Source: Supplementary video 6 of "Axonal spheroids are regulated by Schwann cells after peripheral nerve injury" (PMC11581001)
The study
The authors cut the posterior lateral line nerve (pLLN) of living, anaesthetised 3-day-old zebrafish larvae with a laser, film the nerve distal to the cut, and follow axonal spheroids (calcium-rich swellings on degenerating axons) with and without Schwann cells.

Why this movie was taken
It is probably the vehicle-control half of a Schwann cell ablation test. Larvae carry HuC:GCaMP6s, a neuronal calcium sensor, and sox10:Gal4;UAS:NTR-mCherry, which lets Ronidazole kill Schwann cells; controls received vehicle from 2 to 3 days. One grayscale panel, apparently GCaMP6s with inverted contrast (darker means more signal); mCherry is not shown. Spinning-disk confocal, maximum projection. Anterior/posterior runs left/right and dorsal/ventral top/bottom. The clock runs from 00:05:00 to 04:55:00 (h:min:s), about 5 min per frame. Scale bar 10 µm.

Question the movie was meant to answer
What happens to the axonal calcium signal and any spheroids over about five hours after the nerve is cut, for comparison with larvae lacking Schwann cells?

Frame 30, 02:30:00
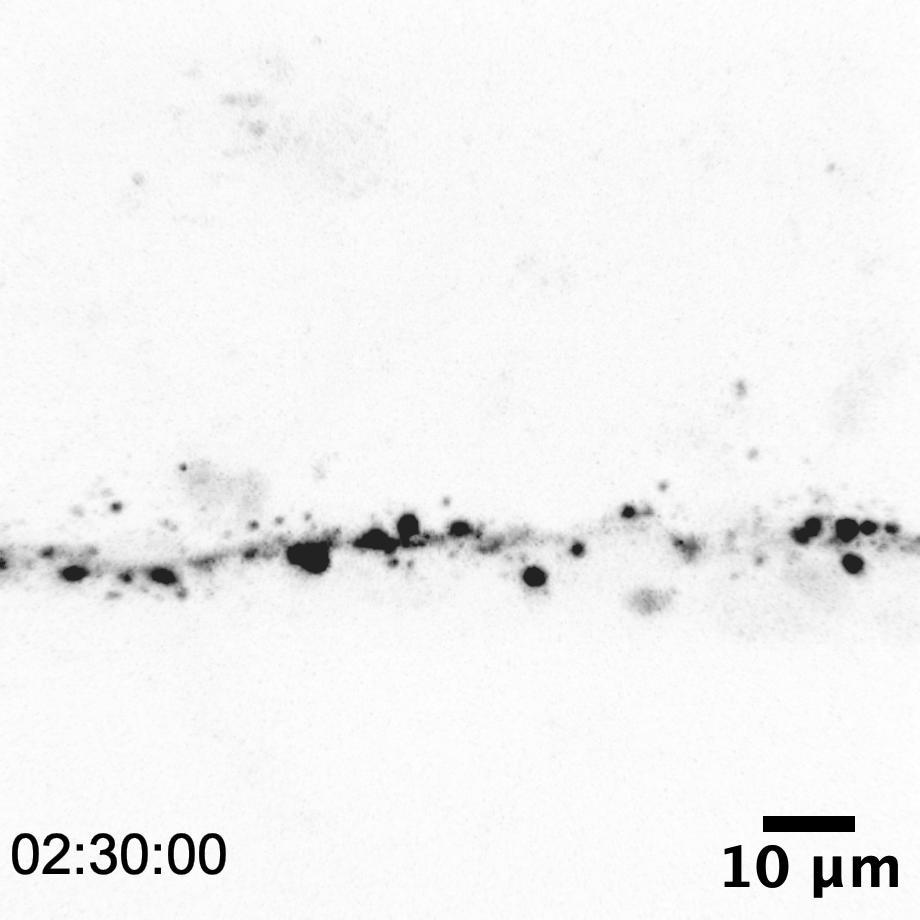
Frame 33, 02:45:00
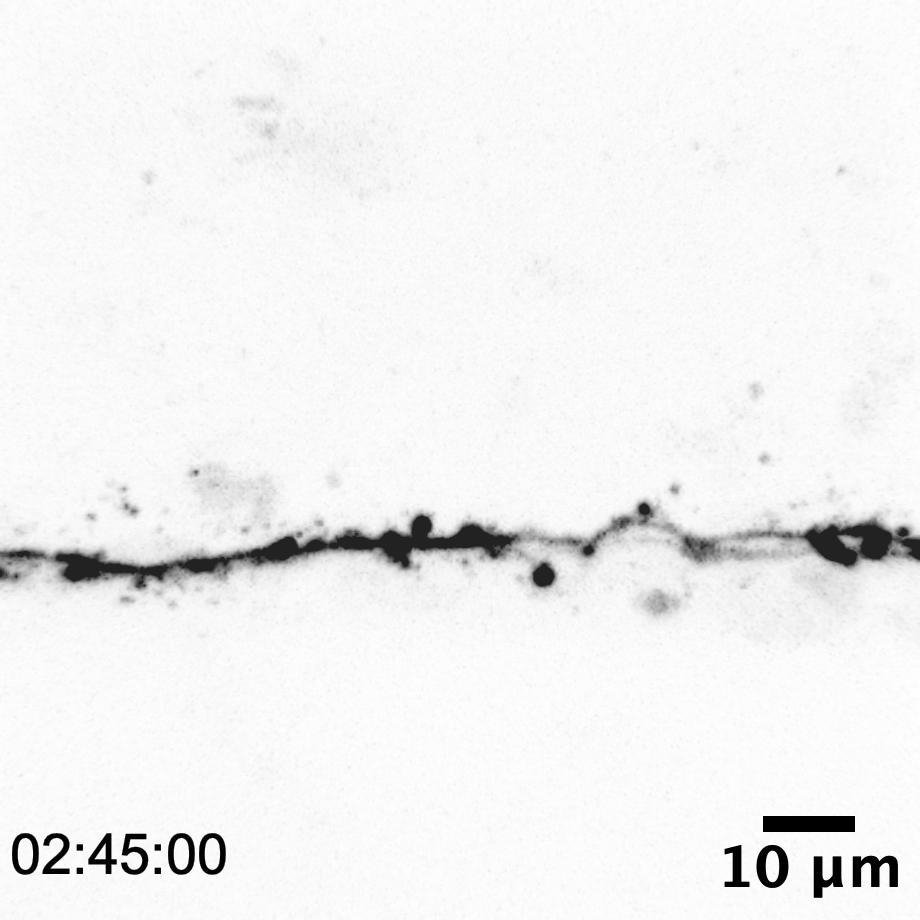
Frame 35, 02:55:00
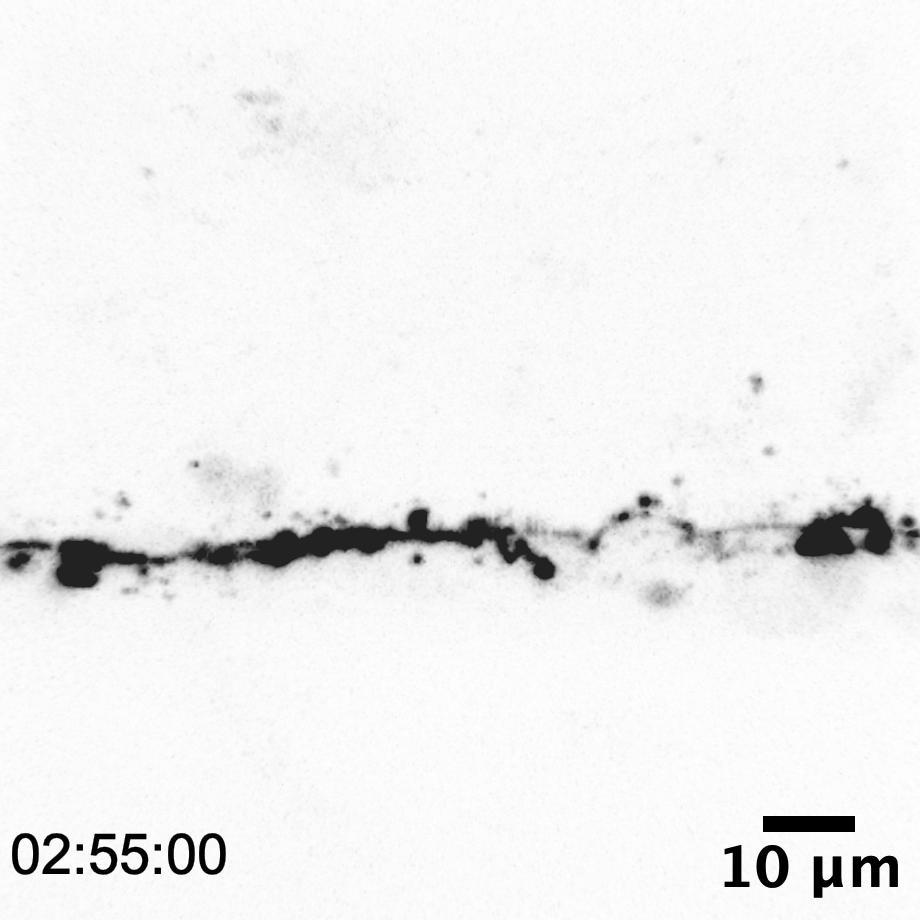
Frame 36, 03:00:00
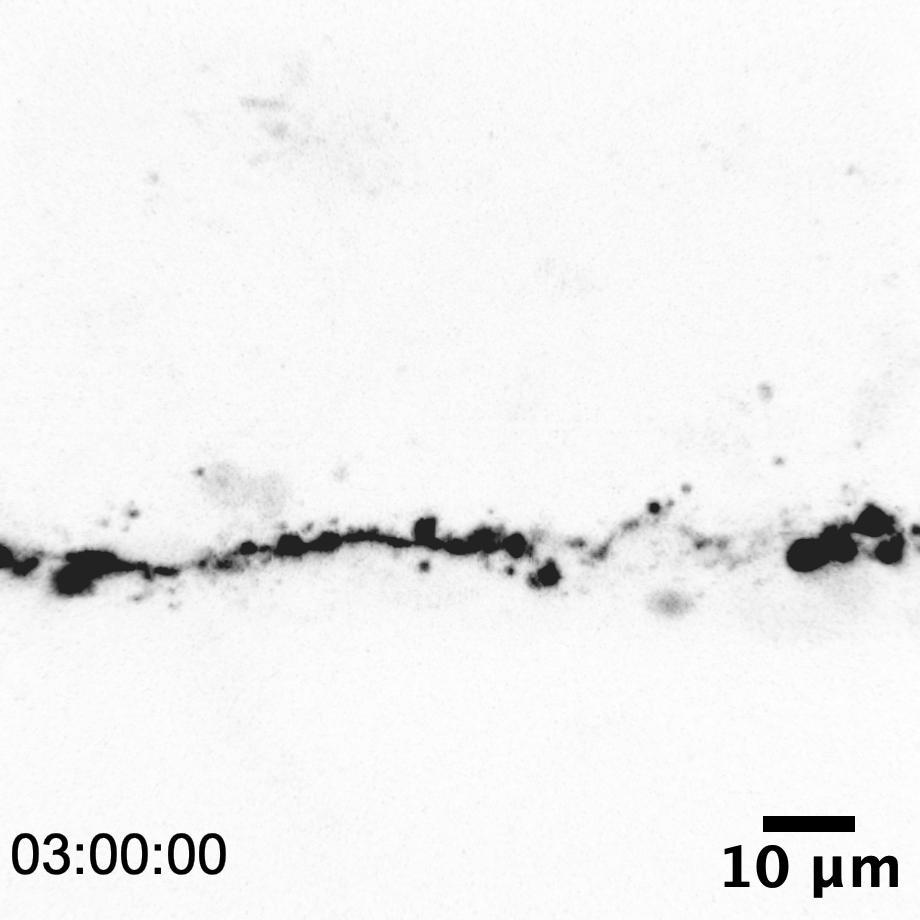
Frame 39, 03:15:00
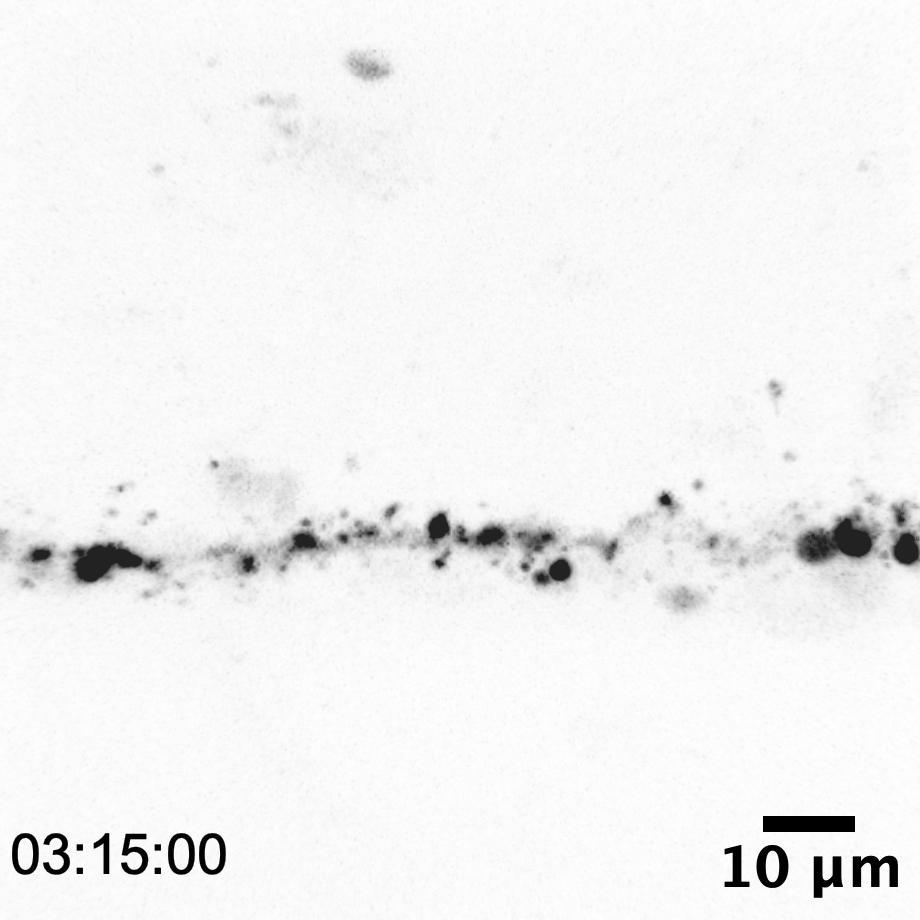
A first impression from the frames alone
Small spheroids stay saturated for hours while the largest late bodies become pale and granular. Seen: the compact dorsal and ventral spheroids, roughly 2-3 µm across, stay saturated to 04:55, the ventral one since about 02:20-02:25. The larger mid-nerve and posterior bodies, about 4-5 µm, turn grey and granular but keep their outlines, even while touching saturated neighbours. Inference: fate may depend on size. Large bodies could have stretched, leaky membrane or sit inside an acid phagosome that dims GCaMP6s, while small ones reseal and hold calcium-bound reporter. Granular texture with a kept outline fits internal breakdown in a compartment better than free rupture. The sample is a handful, large spheroids can also vanish abruptly, and display saturation hides slow loss in thick small bodies.

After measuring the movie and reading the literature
Some big axon swellings dim stepwise, others don't
After a fish nerve is cut, three larger swellings on the dying axons turned pale (two of them in sudden steps) while two small ones stayed bright for hours, but other large swellings stayed bright and small ones faded, so this movie does not show that size sets the outcome.

What is missing comes first. The images are clipped at grey 221, so slow loss in dark beads cannot be seen; my fit to recover it was unstable. No membrane, pH or phagocyte marker is present, so no cause can be tested. A test of size against persistence was inconclusive.

When an axon is cut, its severed part swells into calcium-rich beads. The first reader proposed that small beads stay bright for hours while large ones turn pale and grainy. Two small beads, ventral and dorsal, do stay clipped to the end. Three larger bodies do turn pale. The posterior-left one is dark in frame 37, grey in frame 38, and then holds for about 105 minutes (203 to 194). Mid-nerve body A dims around frames 44-47, holds, then drops from 183 to 125 between frames 55 and 56. Body B drifts down and vanishes. A faint reference body and the neighbours do not change then, so the dimming is not focus, bleaching or rescaling.

Size does not explain this cleanly. The largest late object, perhaps fused bodies, stays clipped in sampled frames 38-52; a 2.8 µm bead fades to a ghost and a 3.3 µm bead vanishes in one frame. Over 15 minutes, 4 of 8 body-frames in the largest class stayed clipped here, against 31 of 46, 52 of 63 and 11 of 15 in smaller classes; in Supplement 6 it was 2 of 5. That leans towards the first reader, but neither correlation is significant and the test is stricter for large bodies.

The movie's identity changes the reading. Frames at 2:10-2:45 match the Ronidazole series of Fig. 6a bead for bead: this larva had its Schwann cells killed. A Schwann cell phagosome is unlikely; skin cells, leukocytes or spared glia are not excluded. Pale bodies also appear by eye in three movies of larvae not treated for ablation as labelled.

The paper describes signal loss without shape change, shows a pale ghost in Fig. 2a, and saw no obvious relation of fate to size. In culture, rupture depends on time more than size.

My reading, about 65%: slow or partial uniform disappearance, perhaps through a leaky membrane (untested). What remains undescribed is the step followed by a plateau, in two bodies of one larva. Unclipped two-colour data with a membrane-entry dye would settle it.

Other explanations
1. Fate depends on size (first reader). For: 2 of 3 pale bodies are about 4-5 µm and the 2 followed survivors 2.2-2.9 µm; largest class persisted least (4 of 8 and 2 of 5 body-frames). Against: correlations not significant (p=0.16, 0.11); the largest late object stays clipped; 2.8 and 3.3 µm bodies dim or vanish in 5 min; source authors saw no obvious relation; rupture in culture depended on time more than size. About 15%.
2. Acid phagosome dims the reporter. For: other cells can engulf axon debris (abstracts). Against: Schwann cells were ablated in this larva; no phagocyte is labelled. Skin cells, leukocytes and spared Schwann cells not excluded. About 10%.
3. Dilution by swelling, or lower calcium as spheroids enlarge. For: body A widens as it pales (frames 44-51); calcium falls as spheroids grow in culture. Against: the posterior-left body pales at about constant width. About 10% as sole cause; may contribute to A.
4. Focus, bleaching or rescaling. Against: reference body and neighbours unchanged. Under 5% for the dimming. Clipping does make dark bodies look constant and smooth; that is unresolved.

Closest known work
Nearest, PMC11581001 (source; read in large part): same nerve, reporter and this very larva; reports uniform disappearance, a long-lived minority and no obvious size relation. Not described in what I read: an abrupt partial dimming followed by a plateau.
PMC7508847 (opened, passages): injured mouse sympathetic axons in culture. Same: calcium-rich spheroids, calcium falling as they enlarge, membrane rupture. Differs: culture, no GCaMP plateau; rupture depends on time more than size.
PMC5296955 (opened, passages): dystrophies near amyloid plaques, larger ones longer-lived over days to months; different disease and time scale, opposite direction.
PMC3780720 and PMC10110399 (abstracts only): extrinsic cells and Langerhans cells in zebrafish axon debris clearance.
Left as new: step-then-plateau dimming in 2 bodies of 1 larva, one with a plateau over 100 min.

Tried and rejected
First puncta script gave no output, rerun in a check with few surviving tracks. Automatic tracking of pale bodies jumped to dark neighbours, so positions were set by hand. Censored brightness fit unstable. Texture persistence inconclusive. Size-persistence test not significant, repeated body-frames, disc criterion stricter for large bodies. Cannot be run here: unclipped intensity, membrane dye, pH-stable label, phagocyte markers.

